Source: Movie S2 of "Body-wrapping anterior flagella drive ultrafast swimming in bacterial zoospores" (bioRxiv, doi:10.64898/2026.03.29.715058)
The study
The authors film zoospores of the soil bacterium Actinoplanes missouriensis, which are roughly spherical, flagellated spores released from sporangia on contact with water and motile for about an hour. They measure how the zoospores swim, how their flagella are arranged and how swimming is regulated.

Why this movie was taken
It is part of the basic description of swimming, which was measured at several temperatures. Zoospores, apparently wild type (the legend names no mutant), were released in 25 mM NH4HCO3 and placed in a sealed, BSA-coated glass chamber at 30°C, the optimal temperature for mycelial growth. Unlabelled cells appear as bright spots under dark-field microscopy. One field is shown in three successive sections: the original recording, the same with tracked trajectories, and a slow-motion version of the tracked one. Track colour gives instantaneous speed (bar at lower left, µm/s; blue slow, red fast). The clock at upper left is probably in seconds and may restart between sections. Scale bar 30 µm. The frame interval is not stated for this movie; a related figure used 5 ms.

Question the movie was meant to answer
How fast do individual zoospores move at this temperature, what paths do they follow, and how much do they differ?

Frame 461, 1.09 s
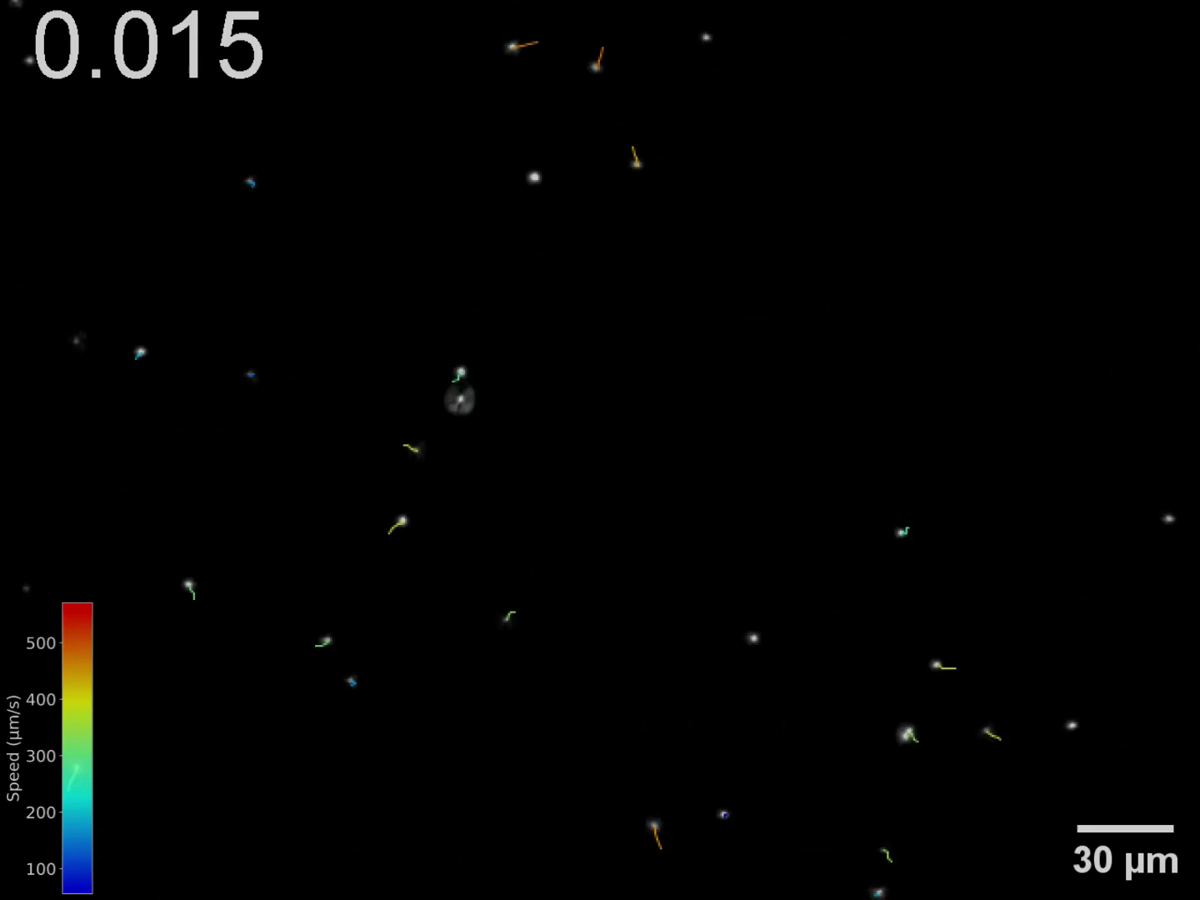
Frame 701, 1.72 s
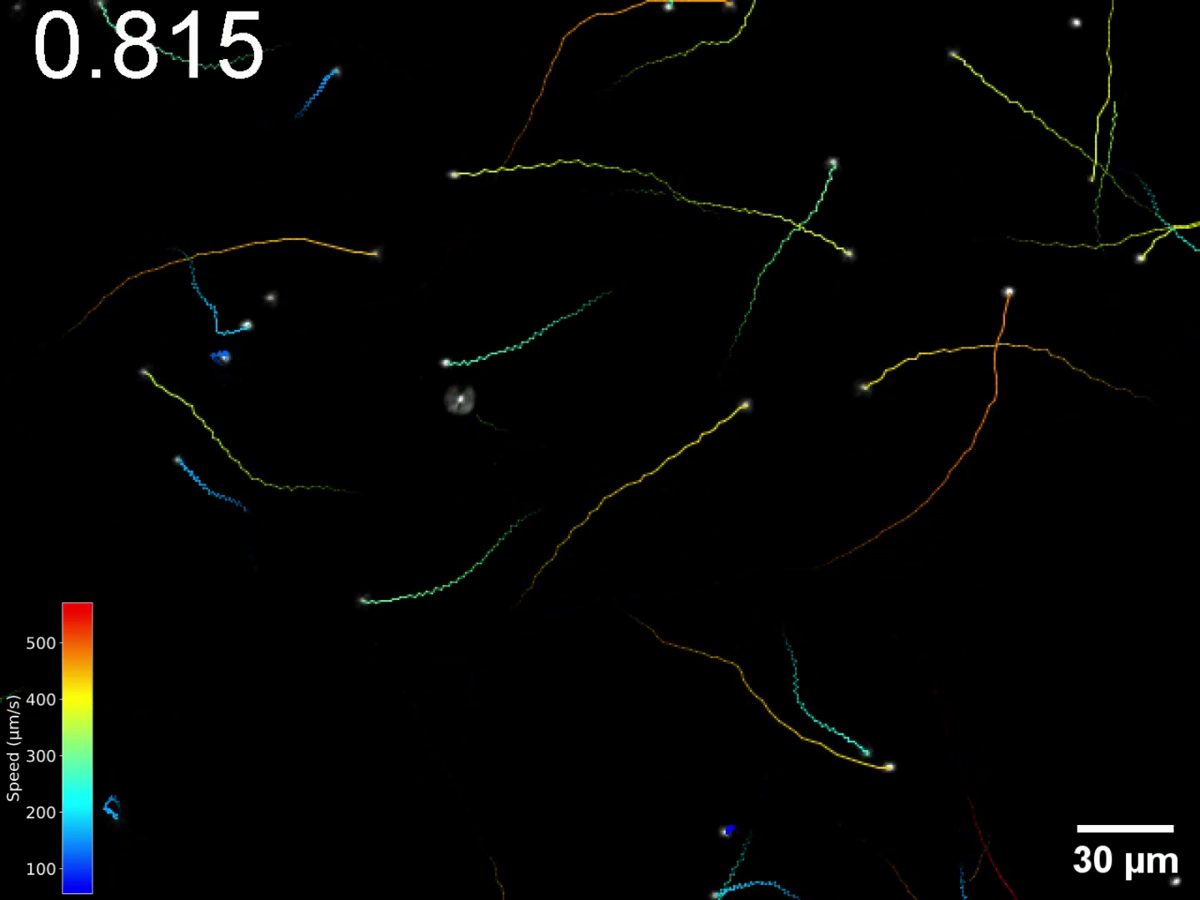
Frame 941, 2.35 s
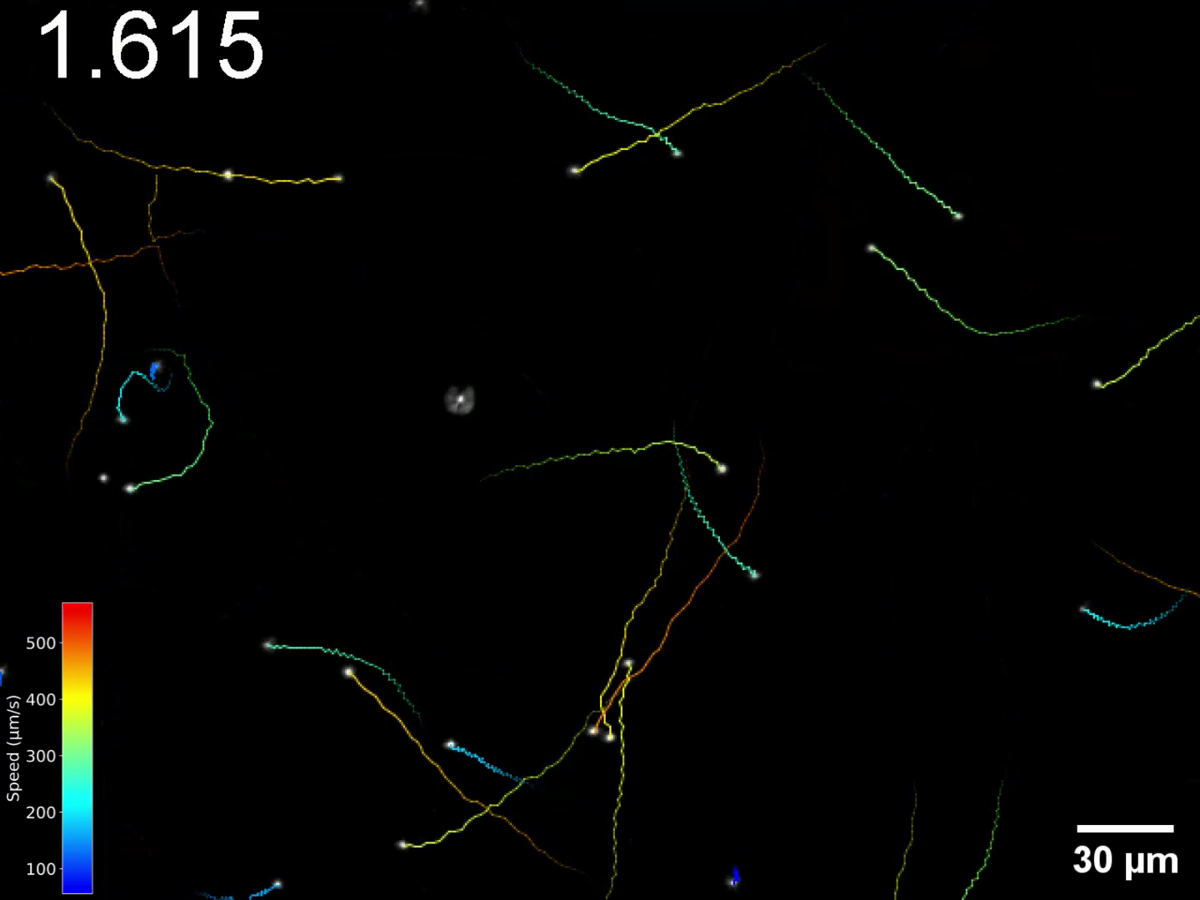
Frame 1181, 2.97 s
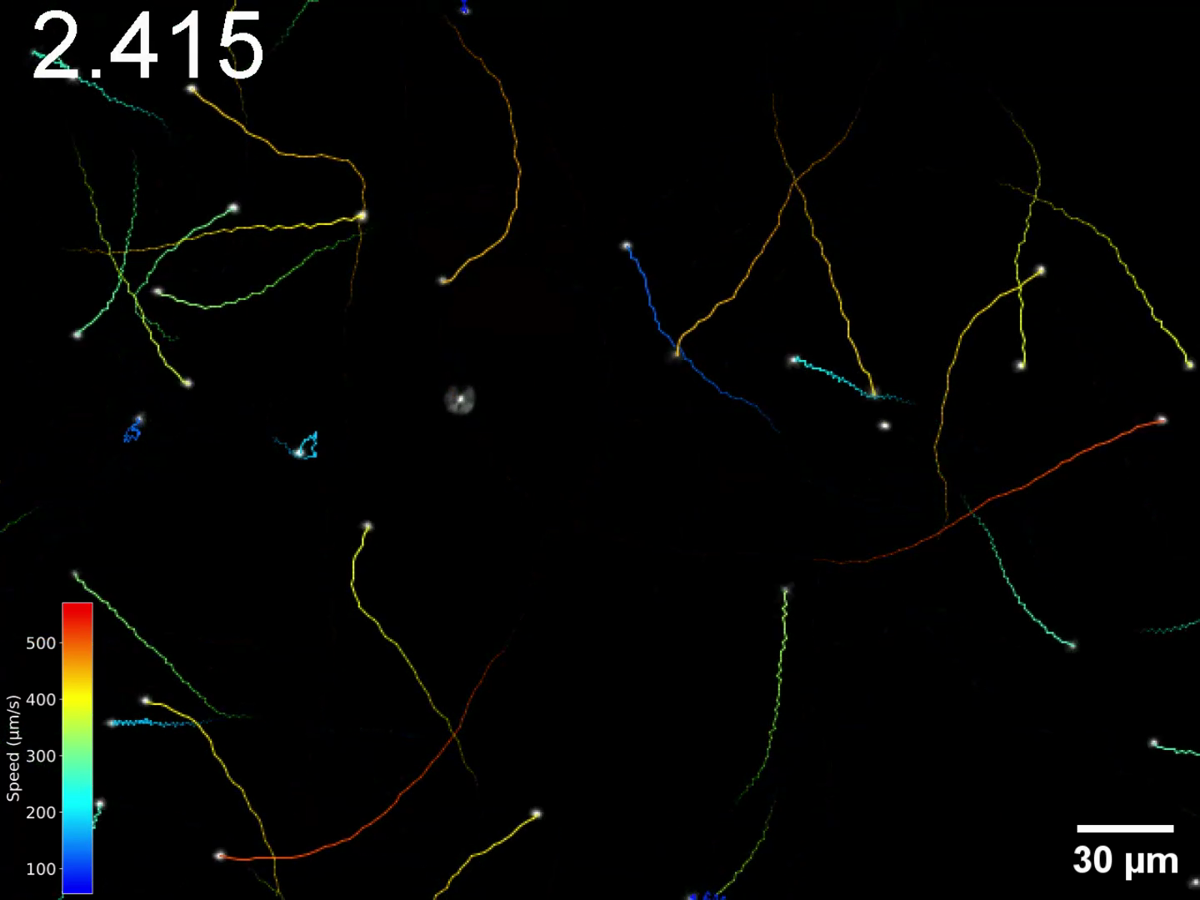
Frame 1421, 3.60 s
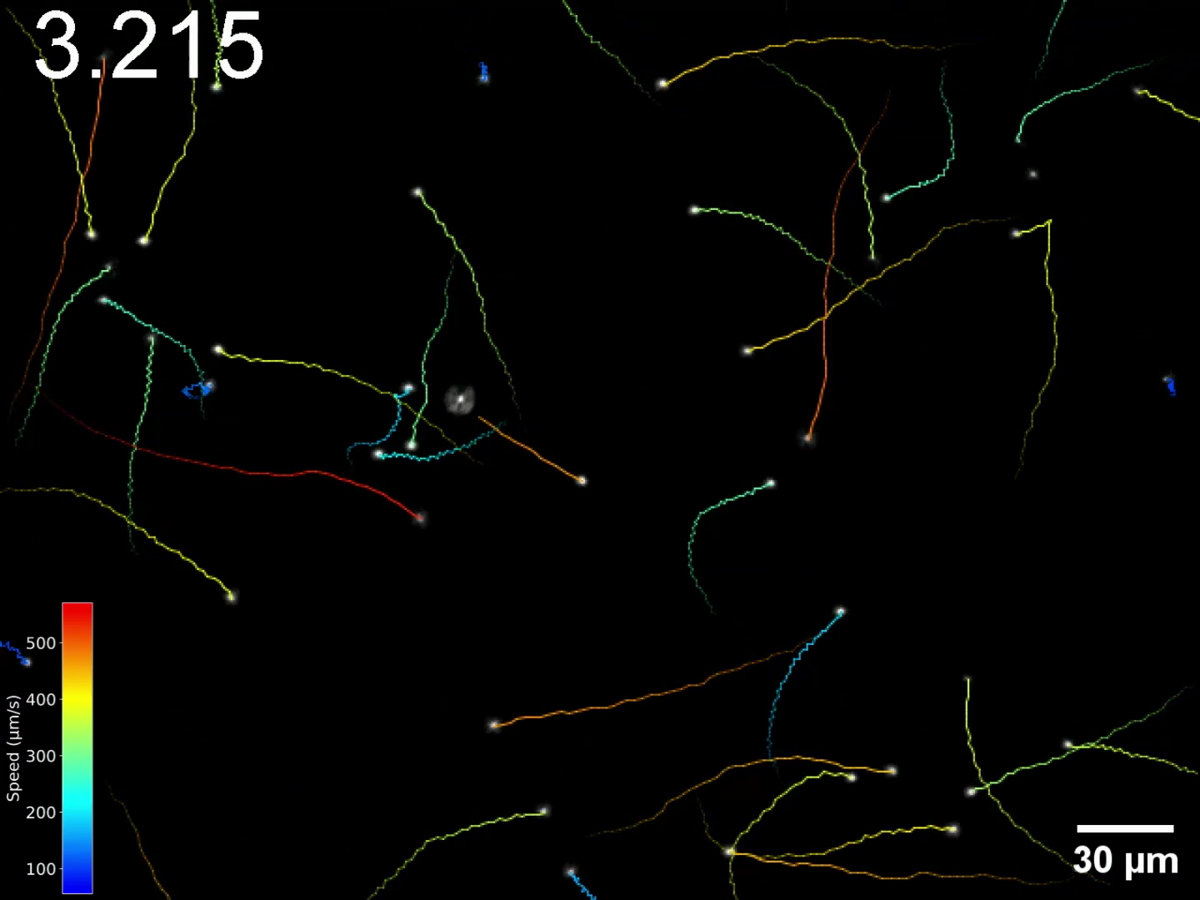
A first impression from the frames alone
Body wobble may scale with speed at a nearly fixed pitch, hidden in fast cells by camera undersampling. Seen: slower zoospores zigzag tooth by tooth, while fast ones weave gently over longer distances. My earlier measurements put the apparent rhythm at 80-100 per second near 250 µm/s, falling to about 40 per second near 450-500 µm/s. Inference: the clock advances in 5 ms steps, so nothing above 100 per second can be represented. If each wobble carried a cell a constant distance of roughly 2.8 µm, the true rhythm would be about 90 per second at 250 µm/s and 160 per second at 450 µm/s. The latter would fold back to about 40, close to what was measured. One constant would then explain both the jagged slow trails and the smooth fast ones. Each cell would advance about one to three body lengths per wobble whatever its speed, as expected if motor rotation rate sets both wobble and swimming speed at low Reynolds number. Smooth tracks would not mean better-aligned thrust. The alternative is a genuinely slower, wider weave in fast cells.

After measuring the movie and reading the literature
Camera rate probably hides fast zoospore wobble
Filmed at 200 frames per second, zoospores seem to wobble faster and then slower the faster they swim, turning over near the camera's limit of 100 per second, so the smooth weave of fast cells is probably an undersampled faster wobble, but no fast cell was filmed quickly enough to prove it and the distance per wobble does not look constant.

Two limits come first. No fast zoospore was filmed at a high frame rate, so what fast cells really do is inferred. And the one test inside single tracks went against a simple speed law.

Zoospores do not swim along clean lines: slow ones zigzag and fast ones weave. The first reader suggested one wobble with a fixed step of about 2.8 µm, made to look slow in fast cells because the camera took 200 pictures per second.

The pattern is real. I read sideways movement from the coloured trails, which carry the 5 ms positions, in 178 tracks. The apparent rhythm is mostly 65-90 per second at 130-200 µm/s (9 of 13 tracks), 85-100 at 210-270 (17 of 24), and 25-60 at 400-500 (42 of 45). Simulated trails with noise alone show no such dependence, while simulated wobbles crossing 100 per second return the same tent. Exposure was about 1.5 ms, so a faster wobble would have been recorded.

A tent turning at the sampling limit is what undersampling predicts. Fast wobble does exist in this species: in S6 one cell's body and flagellar signal oscillate together at about 86 Hz at 24 µm/s, and in S4 one bundle swings at about 113 Hz at 75 µm/s. The paper's flagellar rates run from about 85 Hz upward, with a rising line. These are slow, labelled mutants at 24°C.

Against it, 33 fast tracks whose speed varied by more than 20 µm/s split evenly, 16 with the predicted negative slope, and the pooled slope is near zero. Projection could explain this, but I did not test it. A genuine slow weave therefore remains possible.

A fixed step fits less well. The law 35+0.28v lies within 12 Hz in 126 of 178 tracks, a 2.6 µm step in 102, and resampling keeps the intercept at 24 to 52 Hz. Most of the contrast comes from 21 slow tracks.

The movie cannot give the true rate: rising laws from 35 or 235 Hz and falling laws from 165 or 365 Hz leave identical 5 ms tracks. Whether the wobble is bundle rotation or body counter-rotation is also untested.

The paper calls the paths slightly helical and plots flagellar rotation against speed, but I found no wobble frequency or sampling limit. Its labelled cells swim at about half wild-type speed. In magnetotactic cocci a finer helix likewise appeared only at higher frame rate. A 1 ms dark-field film would decide.

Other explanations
1. Falling law 165-0.28v: fast weave genuine, slow zigzag folded. For: 120-130 Hz at 120-170 µm/s is closer to Fig. 2d's cloud than 69-83 Hz. Against: Fig. 2d's line rises, and 450-500 µm/s would need about 12 µm per wobble. About 15%.
2. Genuine rise and fall, no folding. For: no within-track trend; MC-1 cocci really do follow a slow large helix with a fast small one. Against: the turn must meet the sampling limit by chance. About 15%.
3. The wobble is body counter-rotation rather than bundle rotation (compatible with folding, not excluded). For: the low rising law lies below Fig. 2d, and 2.9 µm per turn is implausibly large beside my estimate of about 3.3 µm for the bundle's geometric pitch. Against: in the one S6 cell the body moves at the bundle rate.
4. Localisation noise or pixel staircase: rejected as the cause of the tent by simulation.
5. Shared vibration: unlikely, because rhythm depends on the cell's speed.

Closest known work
Nearest: PMC7010408 (opened in passages), magnetotactic cocci MC-1 above 500 µm/s on a double helical path. Same: fast coccus, helical track, a finer motion seen at 1,640 fps and not detectable at 400 fps. Differs: another organism, two real helices, no apparent rhythm plotted against speed in the passages read.
PMC7522084 (opened in passages): E. coli speed against flagellar rotation, 0.08-0.16 µm per turn. Same idea of advance per turn; differs in organism and in reading flagella, not body wobble.
PMC6356978, PMC3909247 and PMC6126814: titles and openings only.
Left as new: the tent of apparent wobble against speed in unlabelled Actinoplanes zoospores. Aliasing itself is textbook.

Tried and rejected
First dot detection was swamped by trails and replaced. The original section is kept only every 133 ms and was used for exposure only. Fig. 2d's line folded at 200 Hz does not match the tent. Constant rates fit 51 (152 Hz) or 77 (76 Hz) of 178 tracks. The within-track test, repeated on tracks with larger speed changes, still gave no negative slope. S8 is too slow. S1 and S3 were glanced at as leftover folders but not measured: frames at 10 ms cannot separate f from 200-f. S4's x-position peak (91 Hz) disagrees with its y and angle (111, 115 Hz). S6 amplitudes are 0.16-0.22 µm and the fit errors ignore serial correlation.

